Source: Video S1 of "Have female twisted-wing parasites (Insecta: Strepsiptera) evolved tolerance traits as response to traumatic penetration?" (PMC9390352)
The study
The authors examine mating in twisted-wing parasites, in which the male pierces the female's body wall with his penis. They measure female cuticle, compare male and female genital shapes, and stage matings. Stylops females live inside a bee, with only the front body part (cephalothorax) protruding from the bee's abdomen; males are free-living and winged.

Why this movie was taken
It illustrates the staged matings between species. The abdomen (metasoma) of an Andrena vaga bee carrying virgin Stylops ovinae female(s) was removed and fixed by its front end to modelling clay in a small clear dish (4 cm wide, about 21 °C). Field-caught males were put in singly. Two clips follow one another, each labelled at the bottom: first a Stylops melittae male, later a Stylops hammella male. Ordinary colour video by macro lens or by phone through a stereomicroscope; no stain. No scale or clock is given, playback speed is not stated, and many frames are repeats.

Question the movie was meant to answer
How does a male of a different Stylops species behave on a bee carrying an S. ovinae female, and does he couple with her?

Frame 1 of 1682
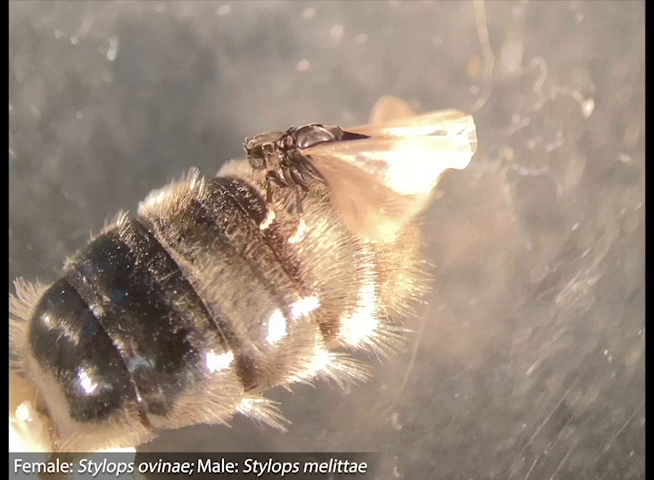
A Stylops female is a wingless, larva-like parasite whose body fills part of the bee's abdomen; only her flattened cephalothorax pushes out between the host's plates, so a male must find and couple with that small exposed part. In other work, virgin Stylops females release a volatile sex pheromone from the cephalothorax, and males, which do not feed and live only hours, track it with branched antennae. The male then grips the host and drives his hooked penis through her cuticle, delivering sperm into her body cavity. With the bee's metasoma detached and fixed at its front end, the bee cannot walk off or groom, leaving a test of whether a male of another species accepts this host and female, and whether he couples.

The S. melittae male has already settled on the hairy rear half of the metasoma. He stands with his head toward the host's front end and his legs planted among its hairs, while his large fan-shaped hindwings, his flight wings, stretch back over its tip. Being on the host fits attraction, but placement in a small dish could also have put him there. The female's cephalothorax is not clearly identifiable and no genital contact is visible, so coupling is not established.

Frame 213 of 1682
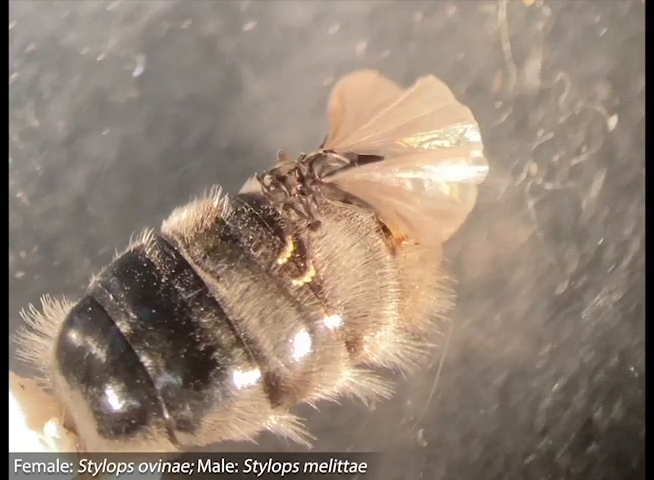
The S. melittae male is now behaving as if he accepts this foreign female. He keeps his station while rocking his body up and down over planted legs, lifting off the host's plates, settling, rising again and ending pressed low. The pale pads of his feet shift along a plate edge but keep their hold; in other work, strepsipteran tarsi bear adhesive hairs suited to gripping smooth cuticle.

When he stands tall, his banded abdomen curls down to an amber structure that stays fixed at the rear margin of a host plate. It is probably the female's cephalothorax; in other work Stylops on this bee usually push out sideways between the fourth and fifth upper plates (PMC10410535). His tip is then at or on her. When he drops, the abdomen straightens or disappears under his wings, so contact may be repeated rather than continuous. In S. ovinae pairs the male first perforates a pocket in her cephalothorax, then anchors for minutes (PMC4850473). The rocking could be attempts at that first step, or simply keep his balance. Penetration itself stays hidden, so genital contact is likely but insemination is unproven.

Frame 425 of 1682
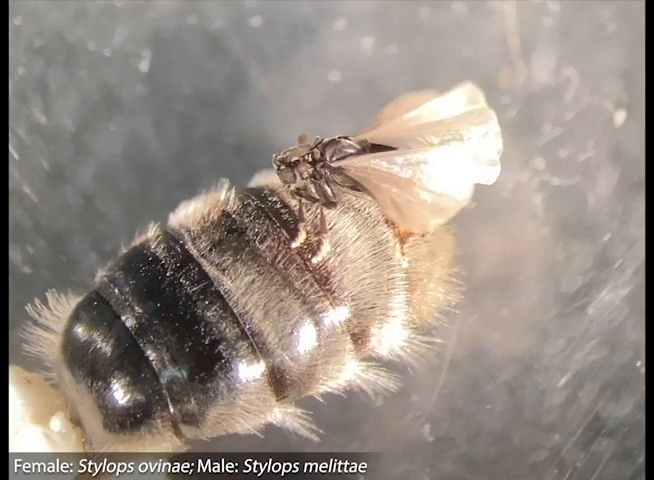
The S. melittae male stays engaged with the female, alternating between two postures rather than turning about one fixed point. When he rises, his curled abdomen ends at the same amber structure on the host plate's rear margin. When he pitches forward and down, the abdomen straightens, and where the wings leave it visible its end lifts away behind her amber part; at other times the wings hide it. He then rises and curls the tip back to her.

Pale membranes between his dark abdominal plates probably let the abdomen fold and unfold this far. Returning to one spot after every lunge argues against aimless probing and fits repeated attempts to place or drive the penis. A penis hooked firmly in her cuticle should instead hold the tip down through each lunge, so lasting anchorage is doubtful here. His foot pads meanwhile re-grip near the plate edge in front, and his spreading wings may help his balance.

The female shows no clear response of her own, as in S. ovinae matings elsewhere, where females stay motionless (PMC4850473). Neither cuticle piercing nor sperm transfer can be seen.

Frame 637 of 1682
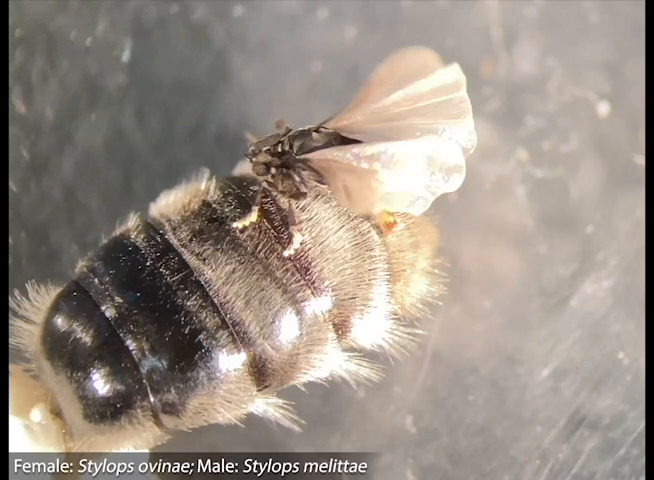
The S. melittae male breaks contact with the S. ovinae female and then returns to her. He first repeats his cycle, standing tall with the banded abdomen looped against her amber cephalothorax, then dropping forward. From one tall stance the abdomen swings off her altogether: its end lifts outward beneath the wings, one hind leg plants beyond her, and her cephalothorax stands bare with a clear gap behind it. After a short spell he folds the abdomen forward again until its tip meets her rear edge.

He let go without leaving the host, and no struggle to free the tip is visible. That makes it unlikely that the penis was locked in her cuticle just before, although an unseen quick withdrawal is possible. In S. ovinae, males may mate repeatedly with one female (PMC4850473), so this could be the gap between two brief couplings, or between two failed attempts.

He finally lowers his forebody and plants one foot farther forward, with his wings covering the abdominal tip, so contact cannot be checked at this moment. His return shows persistent mating motivation toward a foreign female, not piercing or insemination.

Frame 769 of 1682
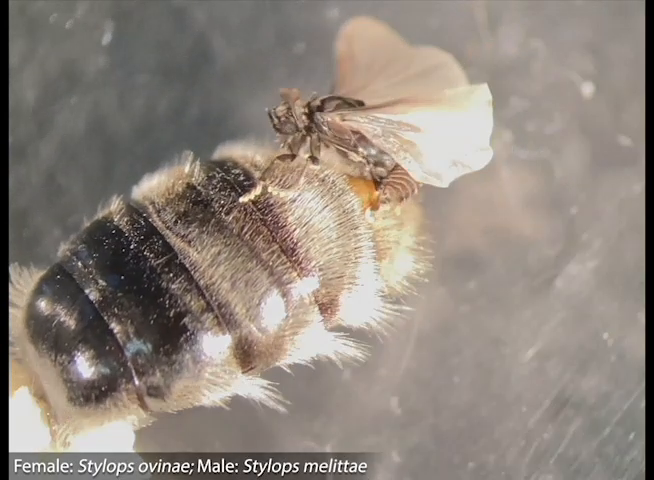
The S. melittae male lunges once more and then settles into his steadiest genital posture so far. He lifts, drops low with his front feet stretched down the host plates, then rises in steps and ends with his head and thorax well clear of the hairs. His feet release their far holds and gather near a plate edge, taking a shorter, higher stance.

During the low lunge his abdomen straightens and is largely hidden by the wings, so the tip cannot be said to stay on the S. ovinae female. As he rises it folds in behind her amber cephalothorax again, and from then on its tip is bent against her through every clear view while his legs and forebody go on shifting. That fits a penis set against or into her cuticle, although steady pressing from muscular flexion could look similar. More of her amber part shows, probably because his wings are out of the way. Piercing and sperm transfer remain unseen.

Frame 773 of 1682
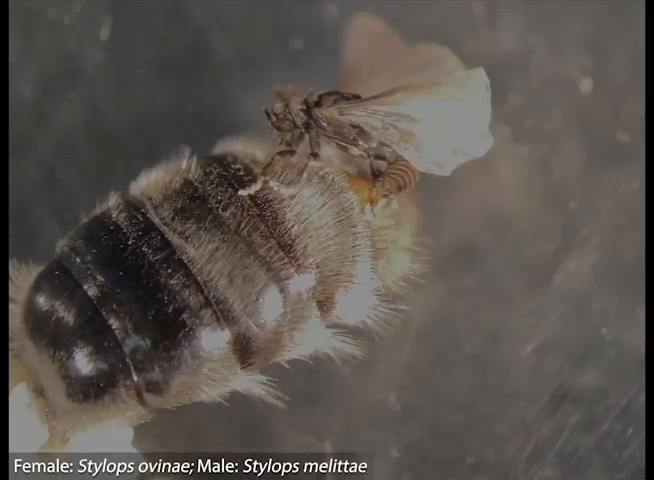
The S. melittae male is still engaged with the S. ovinae female, and his posture barely changes over these few frames. His forebody stays raised on extended legs and his front feet keep their hold near the plate edge. His banded abdomen is still looped behind her amber cephalothorax with its tip bent against it. The overall darkening is the clip fading out, not a change in either animal.

The clip therefore seems to be ending during a bout of contact. He accepted this foreign female and probably made genital contact more than once, with a visible separation in between, but how long this last bout would have continued and how he would have released her remain unknown. His raised stance need not be the start of withdrawal, since his tip has not moved away. Whether he pierced her cuticle or passed sperm is also unresolved.

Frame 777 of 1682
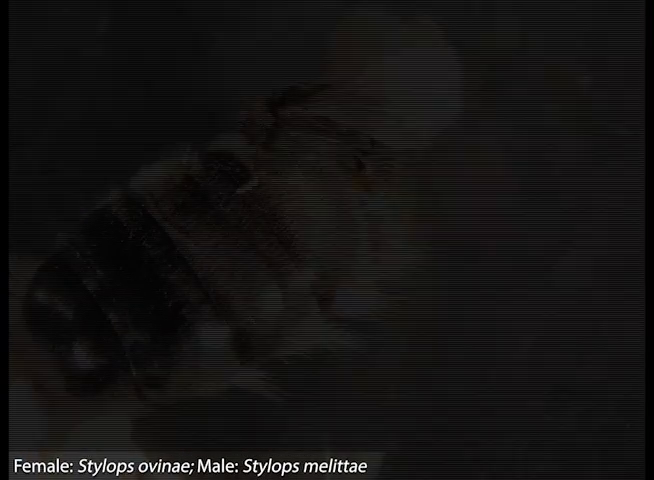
The S. melittae male is still standing over the S. ovinae female as the clip fades almost to black. His head and thorax remain well clear of the host's hairs, perhaps leaning slightly farther forward than before, and a pale foot pad keeps its hold near the plate edge. His hind end stays behind the female's amber cephalothorax, though the fade makes exact tip contact uncertain.

Nothing here shows another forward lunge or a withdrawal. He is probably holding his last stance with leg and abdominal muscles keeping the tip near her. No release is visible, so genital contact remains the likely reading when the clip ends. Cuticle piercing and sperm transfer remain unproven.

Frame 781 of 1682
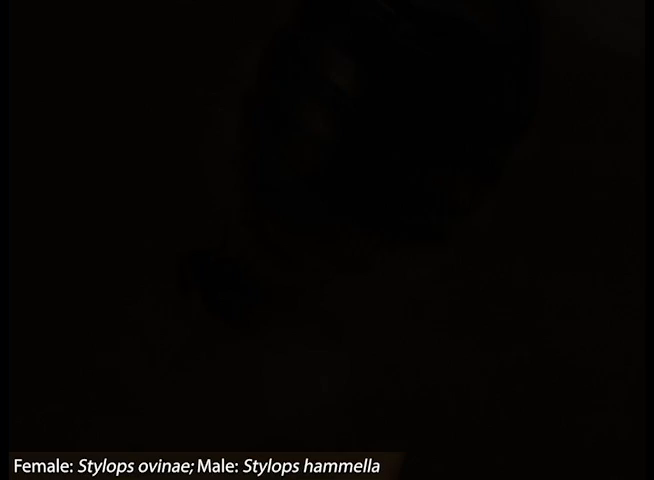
A second encounter begins here: a S. hammella male is now paired with S. ovinae, and the cut means the S. melittae male was not seen to leave his female. The new male is probably the small dark body at the hairy rear fringe of the host's metasoma. He is close enough to be touching it, but the fade-in is too dark to tell whether he holds the bee or has only just reached it.

Several amber patches stand out along one side of the dark metasoma, with another near the opposite edge. They lie in a row, one per curved plate, so they are more likely shine on the bee's cuticle than female cephalothoraces, even though one bee can carry several Stylops. The male's closeness could reflect attraction to female pheromone or simply where he was placed in a small dish. One dim view gives no direction of travel, so whether he accepts this host remains open.

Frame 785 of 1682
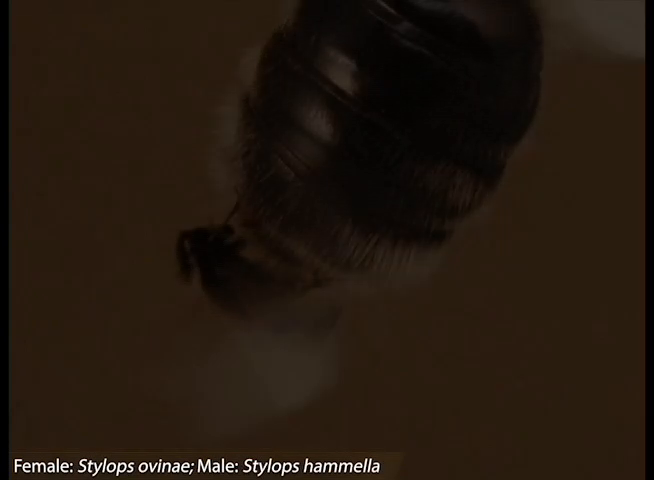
The S. hammella male is at the host's rear margin, although whether he has found a female is unknown. As the clip fades in, his dark head end, with what look like branched antennae or forelegs, sits against the hairy fringe of the metasoma, and a thin appendage reaches toward it. His body runs back along the fringe, and the pale haze behind is probably his spread hindwings, possibly beating or out of focus. He may be clinging to its hairs, alighting or walking past.

The patches along the metasoma now show host hairs and plate grooves crossing them, confirming them as shine on the bee's cuticle. No S. ovinae female can be identified yet, and no genital contact is visible. The brightening accounts for most of the change, so his movement cannot be judged.

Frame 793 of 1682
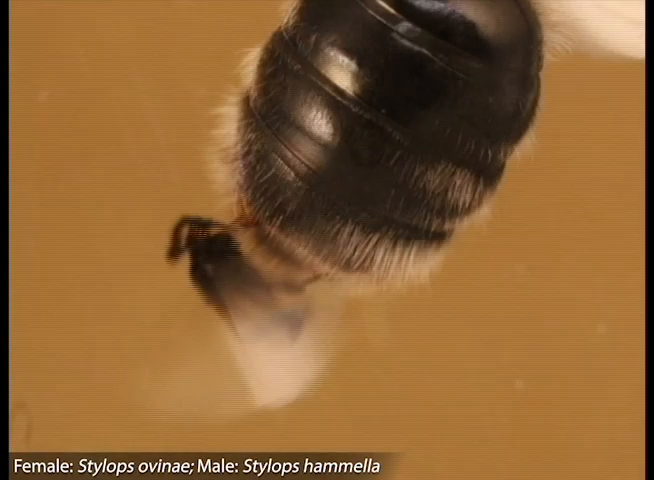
The S. hammella male is fluttering while he holds onto the rear of the host, so he has reached the bee but has not visibly found a female. His dark forebody barely shifts and slender legs reach into the host's hair fringe. His hindwings, meanwhile, change shape and blur from view to view, and a faint veil comes and goes over the host's rear plates, probably the other wing sweeping across. This settles the earlier doubt about the haze: it is mostly his moving wings. Wingbeats with planted feet could steady him after alighting, or help him climb or turn; in other work, Stylops males also flutter as they approach females.

The dark, curved appendages at his head are probably branched antennae, which would carry the pheromone receptors. A small reddish-amber spot shows at the host's edge beside him, but it could be bee cuticle rather than a cephalothorax. No genital contact is visible, so attraction and coupling remain unproven.

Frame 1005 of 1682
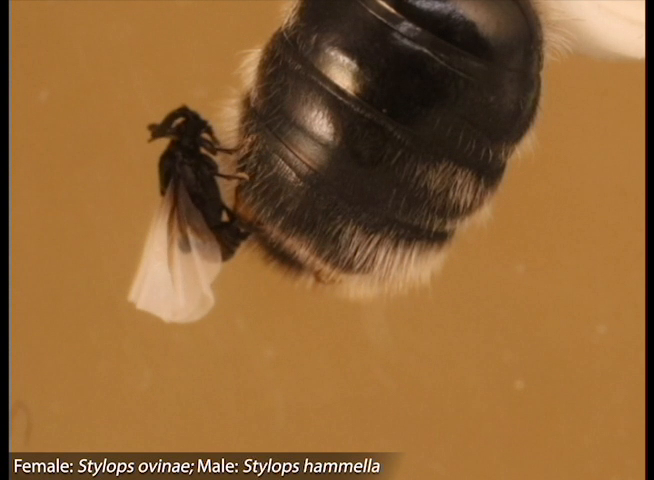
The S. hammella male has moved from arriving to what looks like coupling with the S. ovinae female. He first flutters with his front feet beside the reddish-amber spot and his abdominal tip free, then steps forward along the host's flank until his hind end reaches that spot. His abdomen now curls in against it and stays there through a pause, another bout of wingbeats and a second pause. That swap, forefeet first and genital end second, makes the spot more likely her cephalothorax than the bee cuticle the last note allowed.

He probably found her by touch or scent and used her position to line up his penis. His legs, reaching sideways into the host's hairs, bear part of his weight, and the wingbeats probably lift or steady a body hanging off the bee's side. The held tip fits genital anchoring, but piercing and sperm transfer are not visible.

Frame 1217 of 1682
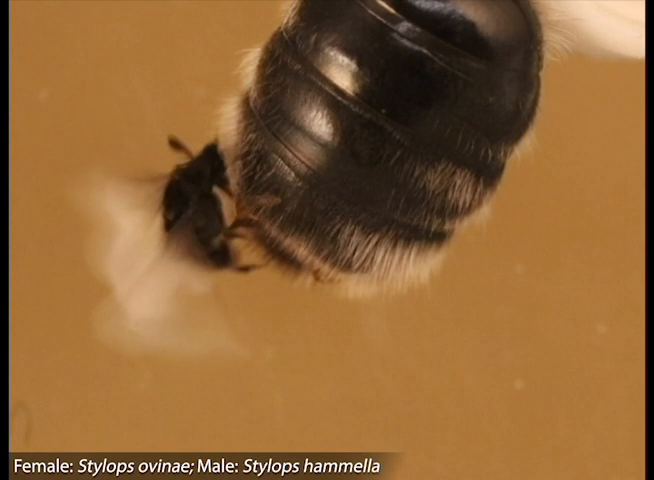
The *S. hammella* male makes his clearest genital contact yet with the *S. ovinae* female, then loses it. After more bouts of wingbeats with his hind end beside her, he folds his wings and pushes his forebody off. His banded abdomen now stretches right across the gap, its tip meeting the host at the rear edge of the reddish-amber spot. It stays there while his front legs shift, a posture like that of the earlier male and what a tip pressed or hooked at her would look like.

He then beats his wings and the tip drops away. The spot is left bare as a rounded, amber body fixed to the host, while a hind leg beside it bridges the gap; a shape that stays put as he moves is probably her cephalothorax, not his foot. His abdomen curls back toward it once or twice, with the tip mostly hidden by that leg. In a later burst of fluttering he drops back along the flank, his legs spread around her and his hind end beyond her with no clear contact. The quick loss suggests that he was not firmly anchored. He is persisting at this foreign female, but penetration is not shown.

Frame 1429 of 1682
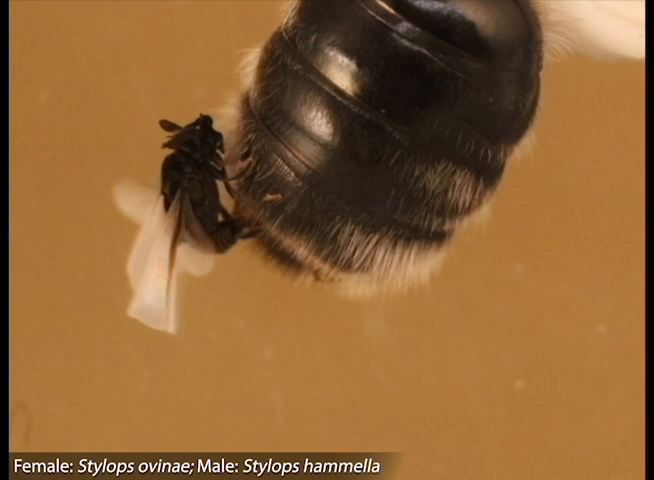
The S. hammella male loses the S. ovinae female, recovers his footing and brings his tip back to her. He first climbs forward along the host's flank and presses his head and thorax against its hairs during a bout of wingbeats. Meanwhile his abdomen hangs free, so only his legs and wings can be holding him. He next straightens away from the flank, front legs still gripping the bee, and brings his hind end back beside her reddish-amber cephalothorax.

When the wings fold, the banded abdomen curls across the gap and its end meets the rear margin of that amber part. It is curled there again at the next pause, after another bout of fluttering, so the slip was a setback rather than the end of his attempt. Abdominal flexion is probably aiming the penis, while the wingbeats help support a body hanging off the host's side. A hind leg is planted just behind the contact and partly masks it, so renewed genital contact is likely but anchoring is not established. Piercing and insemination remain unproven.

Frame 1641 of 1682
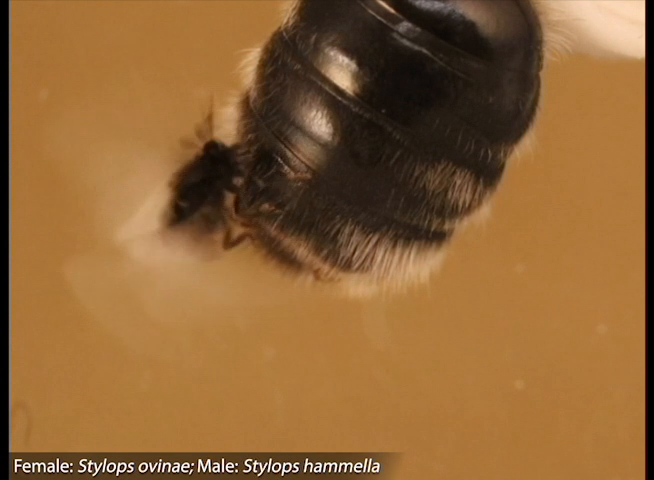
The *S. hammella* male is still striving to stay with the *S. ovinae* female, but his contact fails again. At first his curled abdomen keeps its end at the rear edge of her amber cephalothorax while his forebody leans away. He then presses his head and thorax to the host and reaches over its plates, beating his wings, with his hind end still near her. After a brief pause and more wingbeats the abdomen swings off, straightens and hangs away. Her amber part is left uncovered, with only a jointed, bent hind leg spanning the gap beside it.

Another short pause finds the tip close but pointing past her. He finally turns his head and thorax into the hairs while his rear points away from the bee. A penis hooked into her cuticle should hold his tip near one point through such movements; instead, his legs seem to be the anchors, with wing thrust probably helping support and reposition him. Brief genital contact early on is likely, lasting coupling is not. His persistence suggests continued mating motivation, though it could partly be a struggle for footing; piercing and insemination are not shown.

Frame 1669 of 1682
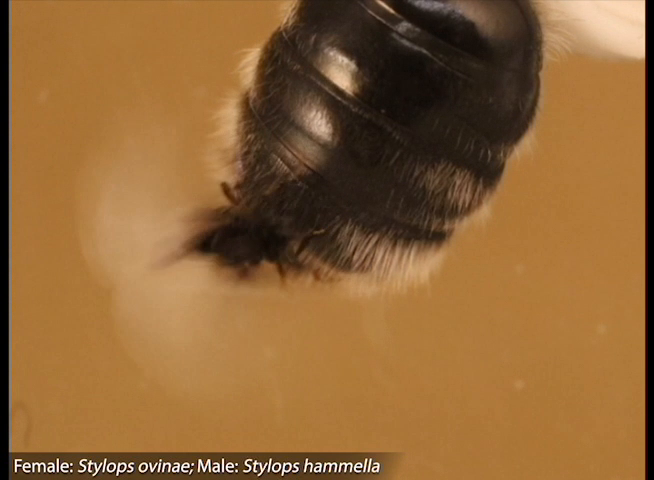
The *S. hammella* male is shifting his grip and seems to be searching again rather than coupling. From his stance beside the flank he swings his head and thorax inward and climbs onto the host's plates, while his abdomen comes to point straight out from the bee. He then slips or steps toward the host's rear tip and ends with his forebody against the hair fringe. His wings beat throughout, and his amber foot segments land at new places on the plates, so legs and wing thrust, not a hooked penis, are holding him.

A free abdominal tip during a pivot this large argues against genital anchoring, at least now. He could be relocating the female with antennae, mouthparts and forefeet; in other work S. ovinae males usually touch her cephalothorax with maxillae and then feet before mating (PMC4850473). He could equally be scrambling for footing. Her amber part is visible beside his hind leg as he begins to turn, then disappears beneath his body and blurred wings.

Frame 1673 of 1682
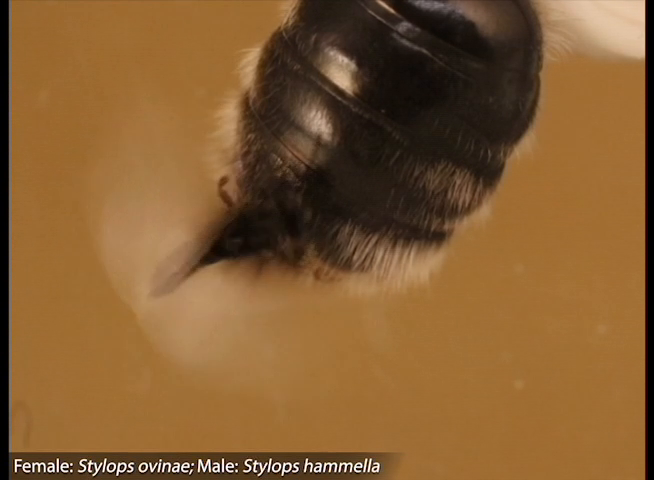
The *S. hammella* male is hauling himself back onto the host rather than coupling. His head and thorax move inward from the rear corner onto the plates, and a thin dark leg or antenna now reaches past a plate edge toward the host's front. Meanwhile an amber foot at the flank keeps its place and bends into a clearer hook. A fixed foot under an advancing body suggests that he is pulling with his legs against footholds on hair and cuticle, while his wings, blurred into broad fans, probably add thrust. The small amber part at the bee's rear tip does not move with him and is probably part of the host.

His body tapers away from the bee toward a trailing wing, so his hind end still appears to point outward, though wings may hide the abdominal tip. This supports the last note's view that he is not genitally anchored. He could be searching for the female or only regaining footing; her cephalothorax stays covered by his body.

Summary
A *Stylops* female exposes only her cephalothorax between the bee's plates, so a male must grip the host with his legs and curl his abdomen to bring his penis against her. Times are frame numbers, because playback speed is unknown.

The *S. melittae* male is already on the host at frame 1. He then alternates between standing tall with his abdomen curled to the female's amber cephalothorax (for example 85–145, 319–382, 592–619) and lunging forward, when the abdomen straightens or is hidden (61–79, 154–175, 292–298, 391, 664–691). At about 547–586 his tip is plainly off her before he curls it back. His steadiest contact runs from about 697 to 775, when the clip fades.

The *S. hammella* male appears at about 781 and flutters on the host's rear by 793. His forefeet reach an amber body fixed on the host's flank, probably the female's cephalothorax, and his abdomen then curls in to it (949–1006). Contact is clearest at 1084–1099, lost by 1120, regained at about 1351–1357 and 1420–1447, and lost again from about 1531. From 1633 to the end he turns onto the host with his abdomen pointing outward. A second small amber part at the bee's rear tip never moves and is probably the host's own.

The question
The movie answers this partly. Males of both foreign species stay on the host, return to one amber part of it and bend the abdominal tip to it, so neither simply rejects the female. Both probably make genital contact, *S. melittae* most steadily at 697–775 and *S. hammella* most clearly at 1084–1099. Neither shows an uninterrupted coupling: each lets go at least once while remaining on the bee. In *S. ovinae* pairs the male perforates the female within about a minute and then stays anchored for roughly 5 to 18 minutes in the filmed matings (PMC4850473). The intermittent contact here looks more like repeated attempts or short couplings. Piercing and insemination are not visible for either male. One clip per species, without a same-species comparison, cannot establish a species difference.

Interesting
1. The *S. melittae* male's tip returns to the same place after each lunge, yet comes fully away at 547–586. The cycle may be repeated attempts to seat the penis in a foreign female's invagination, or a series of brief matings. I am confident of the separation, not of its cause. Freezing pairs in the curled posture for micro-CT would show whether the penis is inside her.

2. The *S. hammella* male beats his wings in most views, whereas the *S. melittae* male mainly spreads and refolds his. His clearest contacts come when his wings are folded (1084–1099, 1354, 1429–1441). Wing thrust may replace missing genital anchorage, or reflect poor footing on the flank; folded wings also simply show the tip better. Confidence is moderate for the contrast, low for the cause. Comparing both species, with same-species controls, on females at matched positions would test this.

3. The *S. hammella* male touches the amber spot with his forefeet before swinging his tip to it (793–877), and returns to it after two losses. In other work *S. ovinae* males usually touch the cephalothorax with maxillae and then feet before mating (PMC4850473), so touch or scent may guide the placement. Confidence is moderate for the order, low for the cue. Tests could offer unparasitized metasomas, covered females, or female extract placed elsewhere on the host.

